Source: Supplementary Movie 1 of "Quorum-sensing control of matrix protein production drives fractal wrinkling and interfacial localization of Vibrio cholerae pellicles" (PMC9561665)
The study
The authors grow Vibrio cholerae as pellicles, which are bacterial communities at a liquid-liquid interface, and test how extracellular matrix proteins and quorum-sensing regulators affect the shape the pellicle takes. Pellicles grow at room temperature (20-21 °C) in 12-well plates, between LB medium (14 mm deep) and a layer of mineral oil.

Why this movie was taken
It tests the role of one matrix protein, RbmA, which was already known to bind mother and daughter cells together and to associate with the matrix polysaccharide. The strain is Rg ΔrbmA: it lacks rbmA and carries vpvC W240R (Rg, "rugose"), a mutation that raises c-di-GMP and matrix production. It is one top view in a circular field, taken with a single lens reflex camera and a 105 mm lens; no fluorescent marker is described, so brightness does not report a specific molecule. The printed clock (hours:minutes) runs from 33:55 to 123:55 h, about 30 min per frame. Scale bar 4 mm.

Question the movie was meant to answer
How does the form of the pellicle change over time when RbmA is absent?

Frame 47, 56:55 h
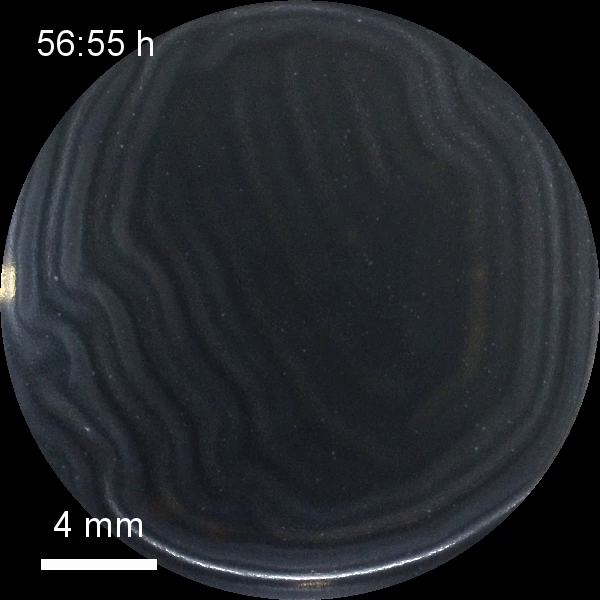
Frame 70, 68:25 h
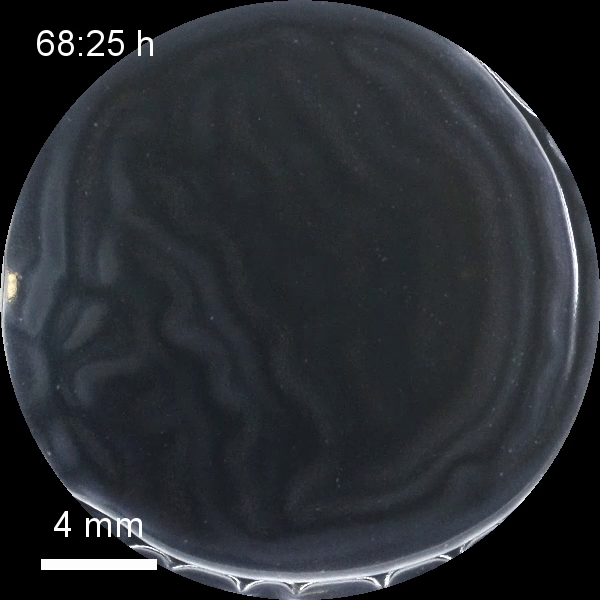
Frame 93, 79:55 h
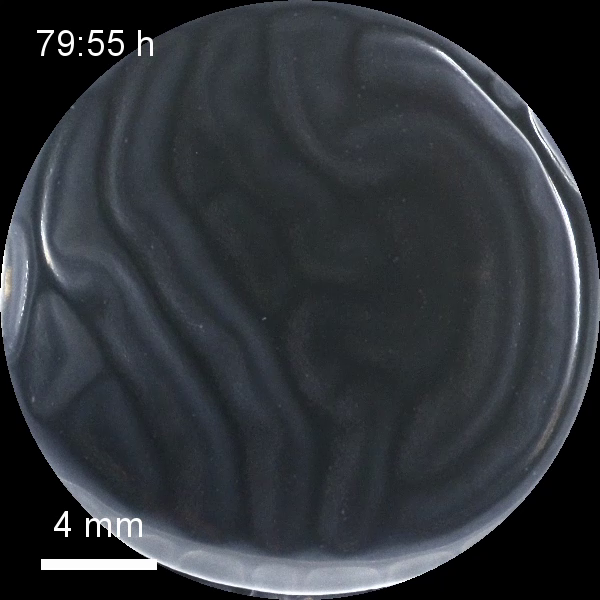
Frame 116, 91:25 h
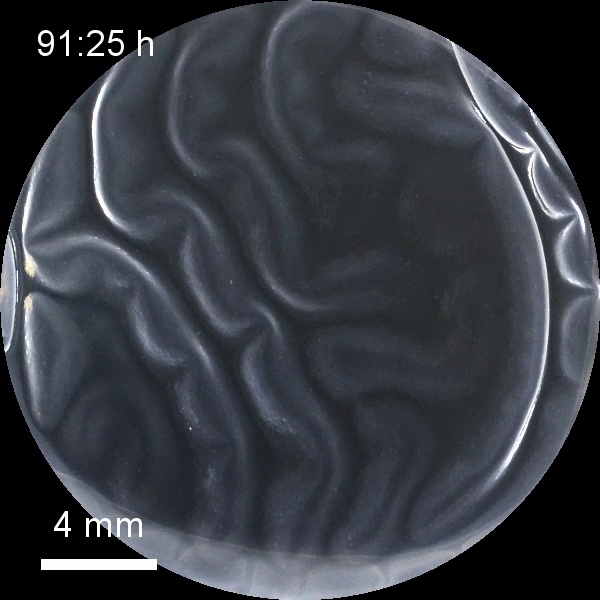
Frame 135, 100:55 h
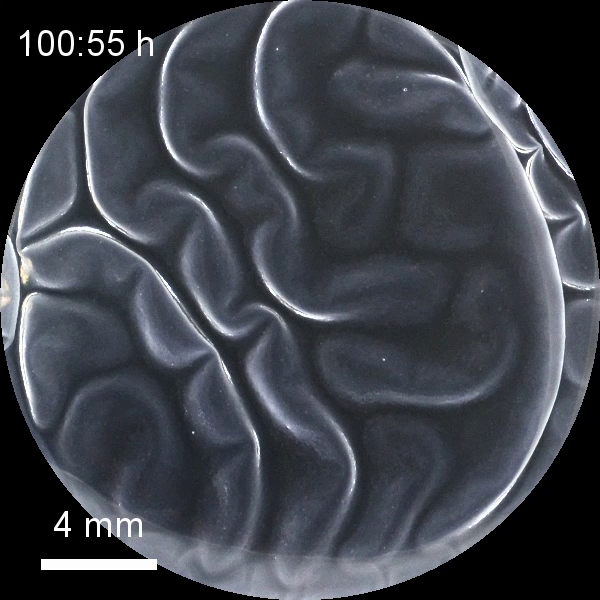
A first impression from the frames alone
Relief coarsens: about 1 mm wrinkles give way to fewer lobes 2-4 mm across. Seen: parallel wrinkles about 1 mm apart at 56:55 h become ridges about 1.5 mm apart by 79:55 h, then domes mostly 2-4 mm across by 123:55 h, and fewer crests cross the sheet. The spreading of specks recorded in the notes is too small to stretch the spacing two- to four-fold, so crests must also be lost at the rim, merge or be absorbed. Known: the notes cite a cascade toward finer wrinkles in the RbmA-containing rugose parent. Inference: loss of RbmA may let a few buckles take up the excess film. Thickening, which raises the preferred wavelength, is an alternative.

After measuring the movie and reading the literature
Wrinkle spacing widens about 1.5-fold, then stops
In a single time-lapse of a cholera-bacterium film lacking the matrix protein RbmA, the wrinkles become about 1.5 times wider apart over a day and a half and then stop, with fewer wrinkles on 10 of 11 fixed lines, but the cause could not be settled and the coarse end state is already in the paper.

The first reader saw 1 mm wrinkles give way to 2-4 mm lobes in a pellicle without RbmA, and argued that wrinkles must be lost because film spreading is too small, perhaps owing to RbmA loss.

The widening is real but modest. Valley spacing rises from 1.20 mm at 56:55 h to 1.70 mm at 88:55 h, then levels off. On fixed lines, 10 of 11 carry fewer valleys by then; these lines cross the same ridges in one well, so they are not independent. A whole-field counter checked on synthetic stripes agrees, and shows spacing falling again late, from 1.87 to 1.55 mm. The larger figure mixes crest spacing with lobe length.

Spreading is not negligible: bright specks move apart 1.30-fold across the ridges over the same frames, and on lines moved with them only 7 of 11 lose valleys. I first took spreading as the main cause. The test that this needs came out against it. In frames 46-66 and 89-110 specks move outward while the relief stays or moves inward; they agree better only in frames 71-86 and during two sudden slips. The specks are not proven to lie in the film. So the reader's inference that wrinkles are lost in the field is partly supported, while whether they exit, merge or flatten is not settled. Later 'merging' lines are, at least on the traced lines, the flanks of a closing crease.

The cause is untested. Thickness was not measured. Movie 6, with rbmA intact, also coarsens transiently before refining, while Movies 5 and 7 end finer than they began; none is a matched parent. In Fig. S2, ΔrbmA wells overexpressing rbmC or bap1 show smaller features, so lobe size is not set by RbmA alone.

The paper already reports that this mutant stalls at ridges and plots a coarse spectrum peaking near 2-3 mm. Earlier work describes the wrinkle-to-ridge sequence and contrasts it with coalescence into folds in passive films. What is left is a short time course in one well and a lead, that specks spread faster than the relief, which needs beads embedded in the film, thickness measurements and side-by-side parent wells. I score it as a new case of a known kind, of low to moderate interest.

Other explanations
1. Passive spreading supplies most of the widening. For: x1.30 across the ridges; only 7 of 11 co-moving lines lose valleys by frame 111; plateau when spreading slows. Against: relief not co-moving in 2 of 5 windows, crests drift 1-1.5 mm against specks. Probability 0.3.
2. Thickening raises the preferred wavelength. For: field brightens more than two-fold, an indirect sign at best. Against: whole-field spacing falls after frame 140 while brightening continues. Thickness unmeasured. A possible cause of the reselection above, not excluded.
3. RbmA loss specifically causes coarsening: untested, no matched parent movie. Against: Movie 6, with rbmA intact, coarsens transiently. What does differ is the late lack of fine wrinkles, the paper's own finding.
4. Counting or display artefact: fixed-line loss is seen on 10 of 11 lines and by a synthetic-checked counter; bright lines change meaning from crests to lobe edges, so only valleys are compared. Probability that all of it is artefact: 0.1.

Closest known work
Nearest: PMC9561665 (source, opened): same strain, stall at ridges, coarse spectrum; lacks a spacing time course.
PMC8157956 (Qin 2021, opened at passages): rbmA-containing pellicles, primary wrinkles about 0.6 mm, then transverse curved ridges, then finer wrinkles; contrasts this with wrinkle-to-fold coalescence in passive films, where length scale grows. Same early stages; here late fine structure is missing and spacing grows modestly.
PMC6453567 (Yan 2019, opened at passages): on agar, wrinkles bifurcate to keep wavelength constant during expansion; here spacing is not held constant.
Others in checks: abstracts only.
Left as new: a 1.4-1.55-fold spacing time course with a plateau, and specks spreading faster than the relief, in one well.

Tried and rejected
My own first reading, that film spreading explains most of the widening, was demoted after a check. Global power spectrum: did not resolve the change. Dome segmentation: over-splits. First relief-flow attempt: no output; replaced by a check. Speck strain in control movies: unfair control. Not possible here: thickness, crest-by-crest fates with certainty, replicate ΔrbmA wells, parent strain under the same imaging.

